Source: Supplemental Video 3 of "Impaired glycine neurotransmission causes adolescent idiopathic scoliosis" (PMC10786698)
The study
The authors look for genetic contributors to adolescent idiopathic scoliosis in patients and use zebrafish to test one candidate gene, slc6a9. It encodes the glycine transporter glyt1, which clears the neurotransmitter glycine from around synapses. Their mutant line carries a 22 bp deletion that gives a C-terminally truncated glyt1.

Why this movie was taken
It is one of three movies of live larvae at 7 days post fertilization: a wild type (Video 1), mutant #1 (Video 2) and mutant #2 (this one, identified from the caption and file order; the frames carry no label). The caption says only "slc6a9 mutant"; whether the fish is homozygous or heterozygous is not stated. A single larva is seen in a round well in what appears to be transmitted light, with no fluorescent marker; a neighbouring well is partly visible at the right. No clock or scale bar is printed, and the frame interval and playback speed are not stated.

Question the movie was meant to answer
What do the body posture and movement of an slc6a9 mutant larva look like at this age?

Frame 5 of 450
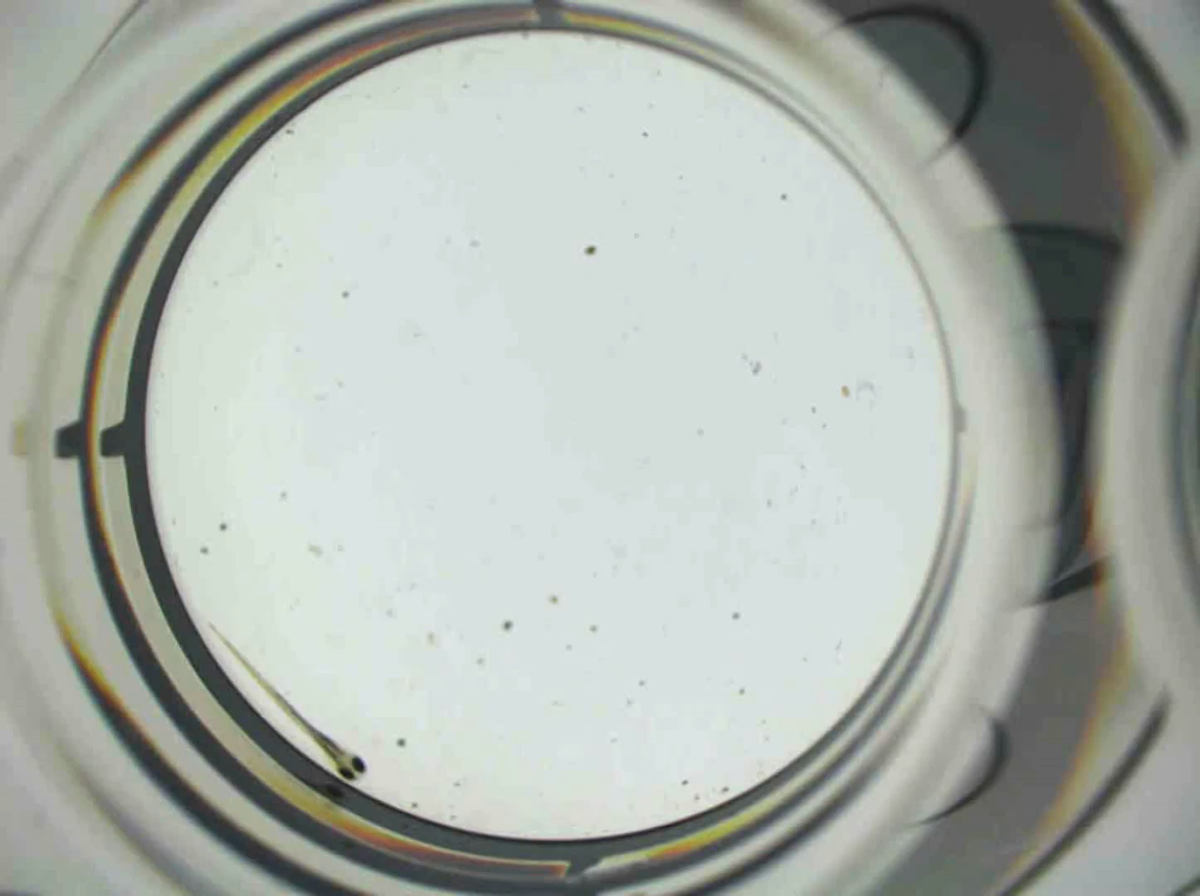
This seven-day zebrafish larva swims with a spinal circuit that alternates the two sides of its body. Excitatory interneurons drive motor neurons on one side, while commissural interneurons crossing the midline release glycine, which opens chloride channels and silences the other side. The axial muscles therefore contract in turn, and larvae of this age normally swim in short bouts separated by rests. Glyt1, known mainly from glia, ends the signal by clearing glycine. If the truncated transporter clears it poorly, lingering glycine could over-inhibit motor circuits or upset left-right coordination. In previously described zebrafish glyt1 mutants, early movement is severely depressed, with later recovery in some. The movie tests whether posture or movement is abnormal in this larva, whose zygosity is unknown.

At the start, the larva lies along the well wall. Both heavily pigmented eyes show from above, one on each side of the head, so it is probably holding a dorsal-up posture. The trunk and tail run nearly straight behind the head, without an obvious sideways curve or the bend of a swimming stroke. Its axial muscles thus show no strong one-sided contraction now, but a single frame cannot separate rest from a glide, or reveal dorsoventral curvature.

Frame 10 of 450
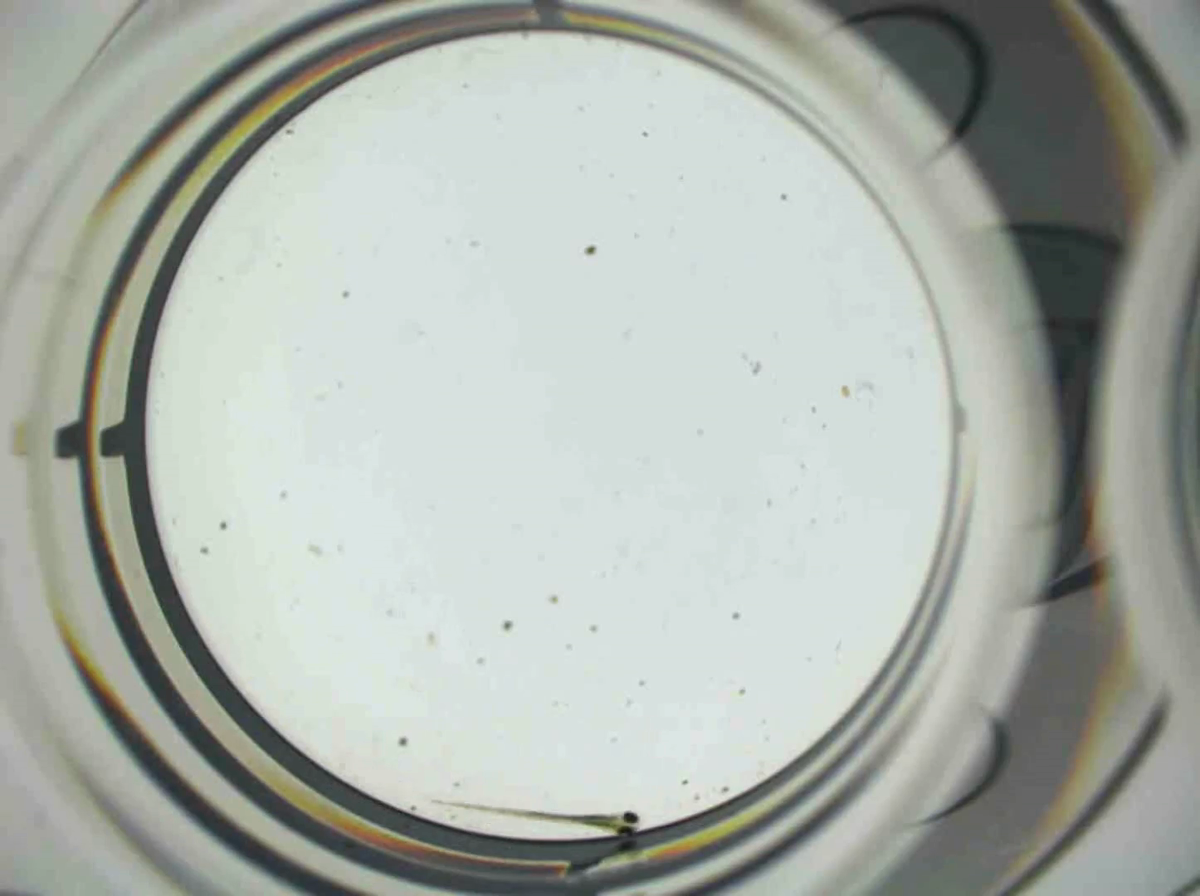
The larva swims forward in two short advances separated by a brief hold, so its hindbrain and spinal circuits can start and stop propulsion. In the first, it moves a little under one body length and its head and tail blur. It then holds almost still before advancing roughly half a body length, with the tail blurred again. Descending hindbrain neurons probably trigger each bout, and spinal networks drive the axial muscles until excitation fades. After each advance the trunk returns nearly straight, with no sustained one-sided contraction.

Its heading turns gradually with the curve of the well, so the larva stays against the wall, either because the wall deflects it or because it prefers edges, as zebrafish larvae often do. Both eyes still show, which fits a dorsal-up posture. Complete paralysis from excess glycine is therefore ruled out for this larva, but left-right alternation and tail-beat rate cannot be resolved, so subtler inhibitory defects remain possible.

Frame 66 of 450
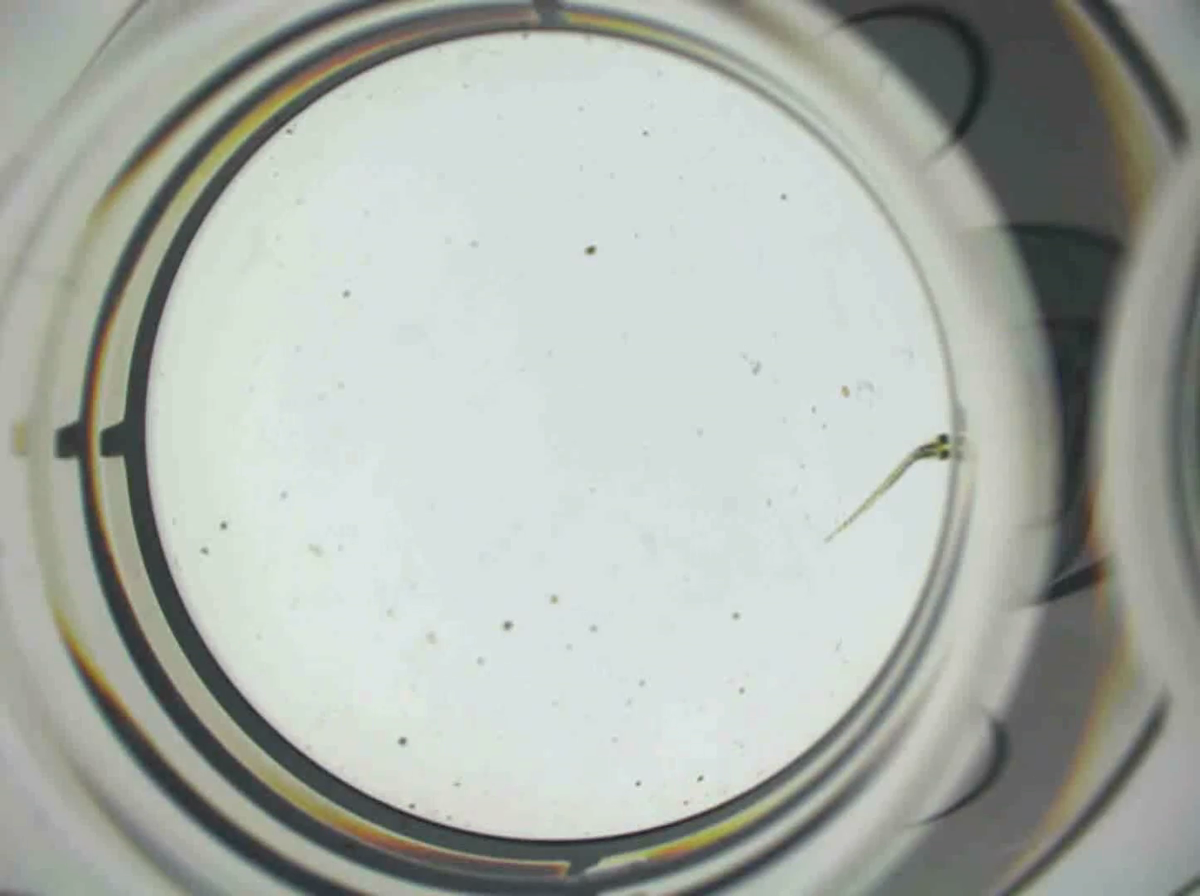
The larva stops swimming nearly straight and then slowly bends behind the head, so the bend belongs to the rest and not to a steering stroke. It first travels about two body lengths along the wall with its trunk nearly straight, pauses briefly, then gains another half length. A last quick tail flick turns the whole body toward the wall, and it stops with the trunk still fairly straight. Over about the next ten frames the head turns further toward the wall while the tail keeps its place, and the bend then holds for the rest of the interval. Both eyes show by the end, so it has not rolled onto its side.

So slow a change, with no tail beat, suggests sustained contraction of anterior axial muscle on the concave side, perhaps by slow fibres, with the opposite side quiet as prolonged glycine inhibition might allow. The head draws slightly back from the wall as the bend forms, so being pushed into it does not easily explain the bend, although contact could help hold it. Because the same body was straight earlier, a fixed spinal curve is unlikely.

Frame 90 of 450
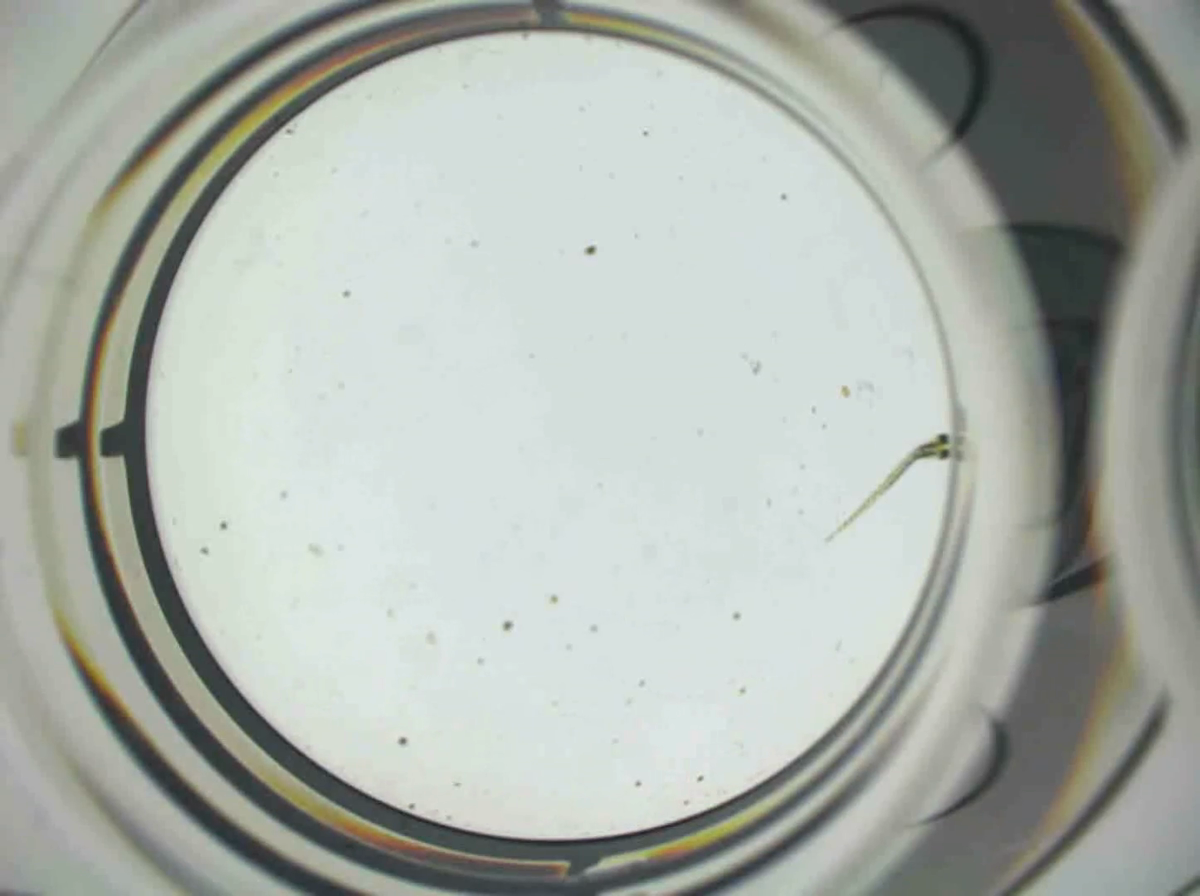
The larva pauses without relaxing its body: it makes no net progress, and the bend behind the head persists essentially unchanged, with the head at the wall and the tail still trailing straight. Its tail is sharp in each view and returns to the same place, so there is no sign of rhythmic swimming, and the swim circuit is probably between bouts.

A resting larva normally lies straight, because the elastic notochord and surrounding tissues straighten the body once muscle force falls. Here the trunk and tail appear free of the wall, so a relaxed body might be expected to swing back into line with the head. That modestly favours tonic contraction of anterior muscle on the concave side, perhaps from unbalanced inhibition across the midline. However, contact of the head with the wall and the body with the well floor could also hold the bend, and refraction at the wall may exaggerate it. The stillness alone does not show excess glycine, since pauses are normal.

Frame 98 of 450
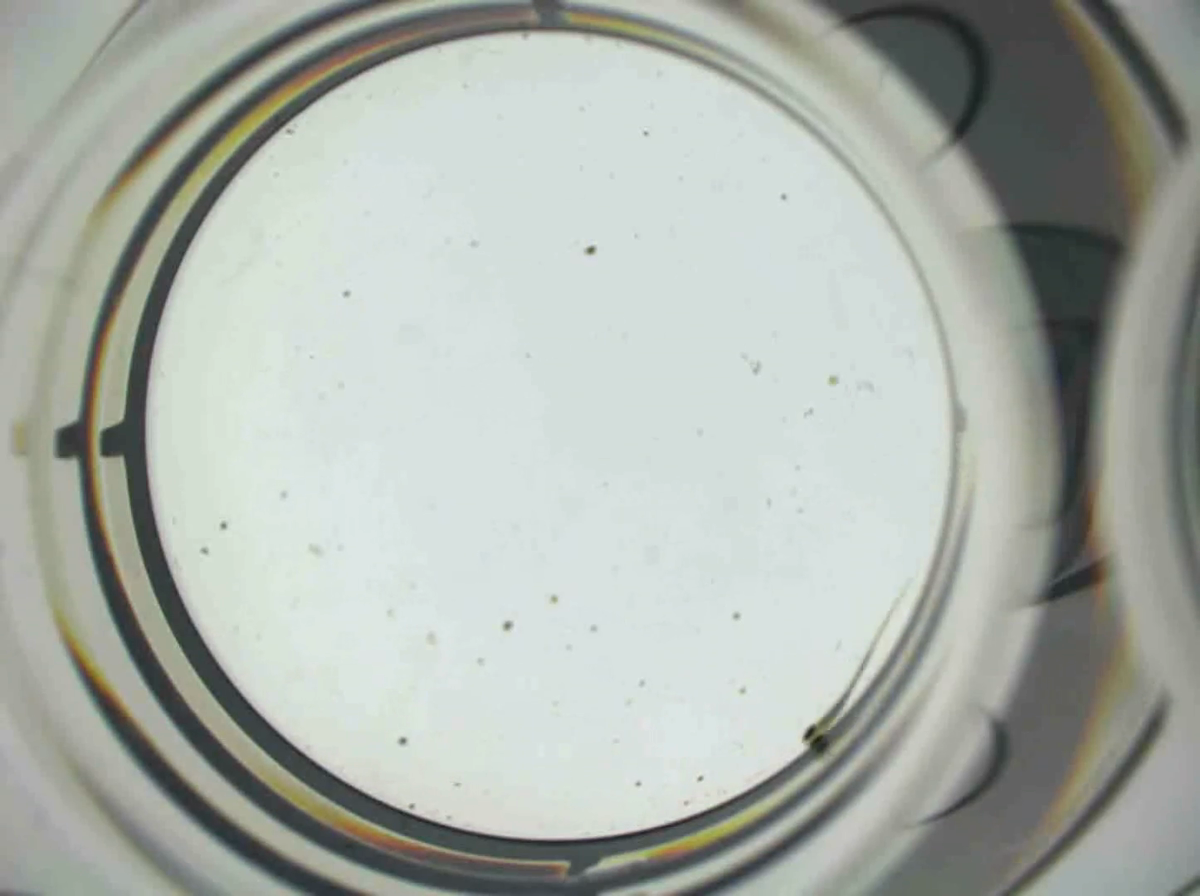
The larva breaks its pause with a strong turn and then a forward swim, which reverses its direction around the well. It first deepens the arch on the side already bent while the blurred tail whips round, and its body axis swings by about 75 degrees. Strong one-sided contraction of axial muscle probably drives this turn, with crossed glycine inhibition keeping the opposite side quiet; the side that was active at rest is the one recruited. After stopping, it holds for a few frames a bend behind the head, concave to the same side as before and slightly deepening. It then swims a little over one body length along the wall and ends with only a gentle curve, both eyes still showing.

This easing argues against a fixed curve, since swimming brings the trunk most of the way to straight. Both bends lay on the same body side, so a reversible resting bias remains possible, and the wall now lies on the larva's other side. Turning, propulsion and stopping all work here, but individual tail beats are unresolved, so left-right alternation cannot be judged.

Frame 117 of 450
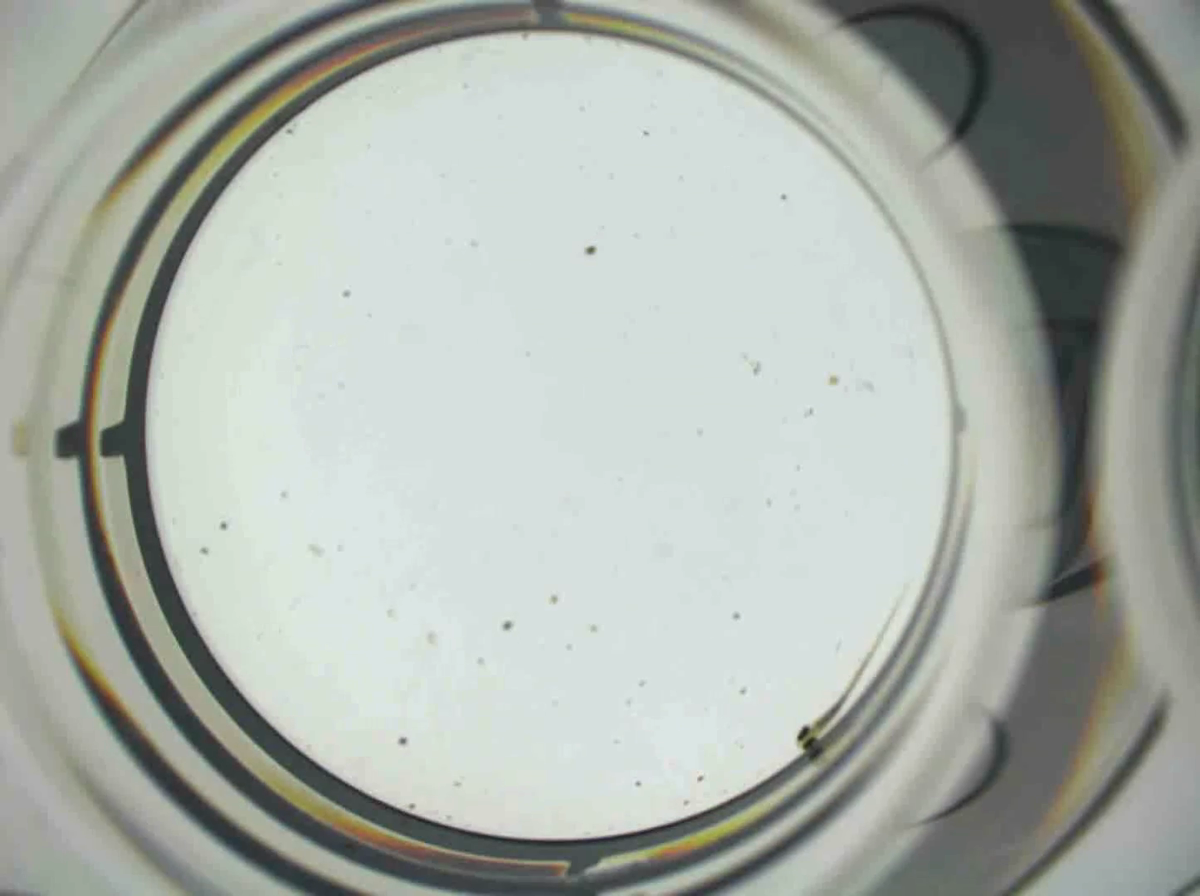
The larva finishes its bout and rests, so the swim drive has probably switched off between bouts. Its head slips forward by only a small fraction of a body length at the start, most likely the last of the glide, and then stays in place. The tail remains sharp and unmoving, with no sign of rhythmic contraction.

This pause is informative because the body stays fairly straight, with only a gentle curve along the well wall and no sharp bend behind the head. The larva can therefore rest without the strong bend it held earlier, which argues against constant one-sided muscle tone: the bend is a state it enters in some rests. The faint curve that remains is concave to the same body side as before, but it also follows the wall, so it says little by itself. Both eyes still show, so it keeps a roughly dorsal-up posture, probably with vestibular control. Stillness of this kind is normal between bouts; without a known frame interval, it cannot be taken as excess glycine inhibition.

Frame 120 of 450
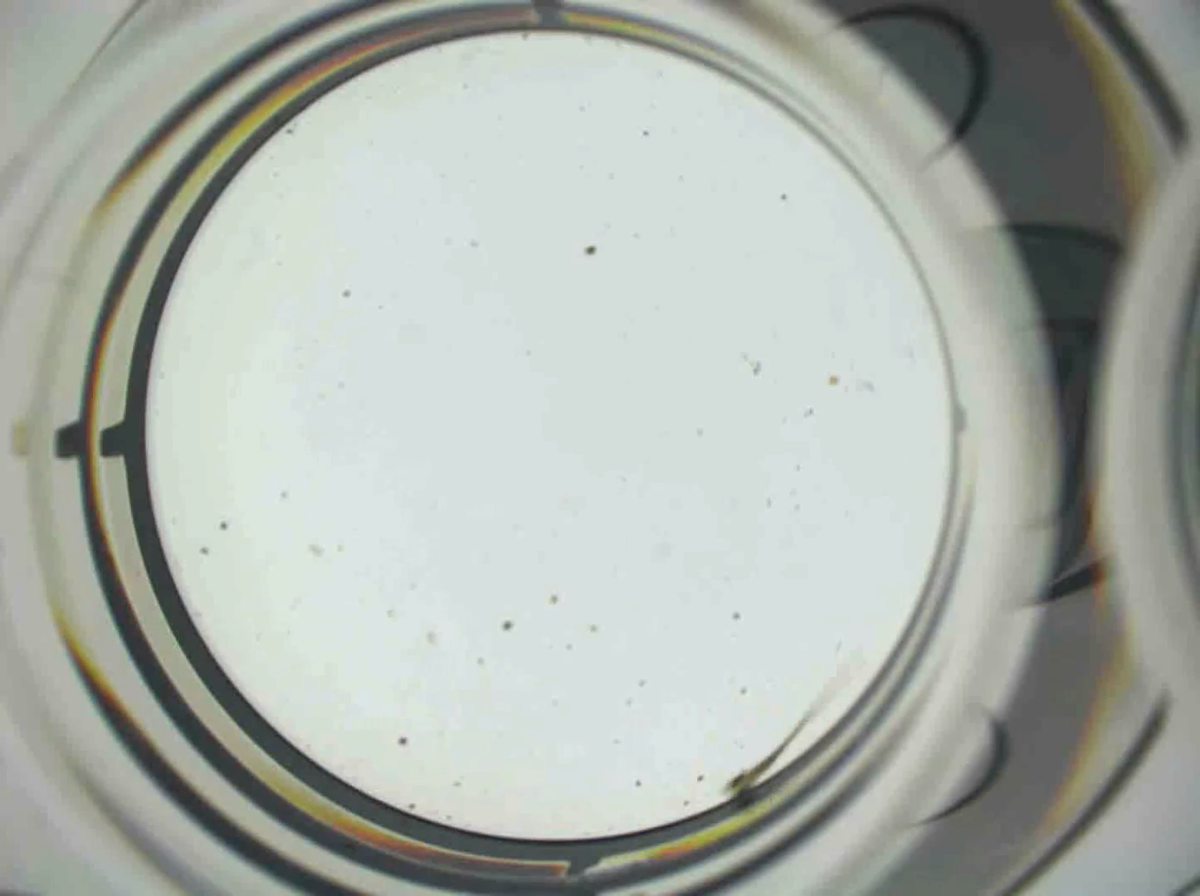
The larva leaves its rest and swims again, as hindbrain drive probably re-engages the spinal circuit. It creeps forward along the wall in two small steps: the head and tail blur during the first advance of about a quarter body length, both sharpen briefly, then blur again as it starts a second. The two steps may be separate weak bouts, or one bout caught at a slow moment.

The tail blurs most toward its tip while the front of the trunk stays nearly in line, as expected when axial muscle contraction travels backward and grows in amplitude, and unlike the large one-sided bend of its earlier turn. That fits gentle forward swimming, which normally needs crossed glycine inhibition to alternate the sides, though the beats themselves are unresolved. The larva gains less ground than in its longer runs, perhaps from low drive or wall drag. Between steps the body is almost straight, further weakening the idea of a constant bend.

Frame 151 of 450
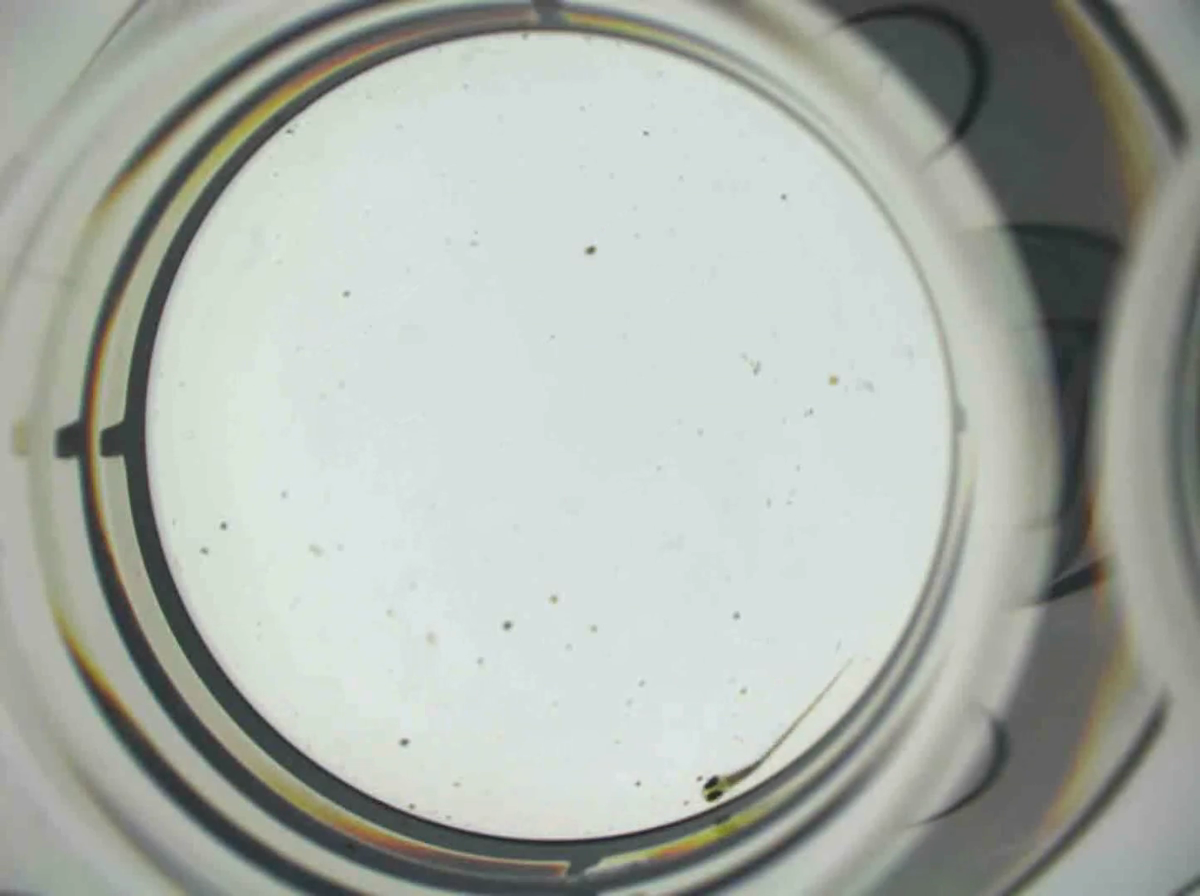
The larva ends its swim almost at once and rests again, so the excitatory drive to its axial muscles was probably brief. It slips forward only about a tenth of a body length, then head and tail stay sharp and in place, with no sign of rhythmic contraction.

About halfway through the rest it begins to bend behind the head, deepening a nearly straight posture by several degrees while the tail stays put. The bend starts while the wall-side eye is still at the wall; the head then shifts slightly forward and clears it. This is a small postural change with no swimming bout. Weak, sustained contraction of anterior muscle is the likeliest cause, although a pectoral-fin stroke or passive recoil from the wall could add to it, and the fins are not resolved.

The bend is concave to the same body side as in the first long rest, although the wall now lies on the other side of the larva. This modestly favours a resting bias over a push from the wall, but does not point specifically to excess glycine.

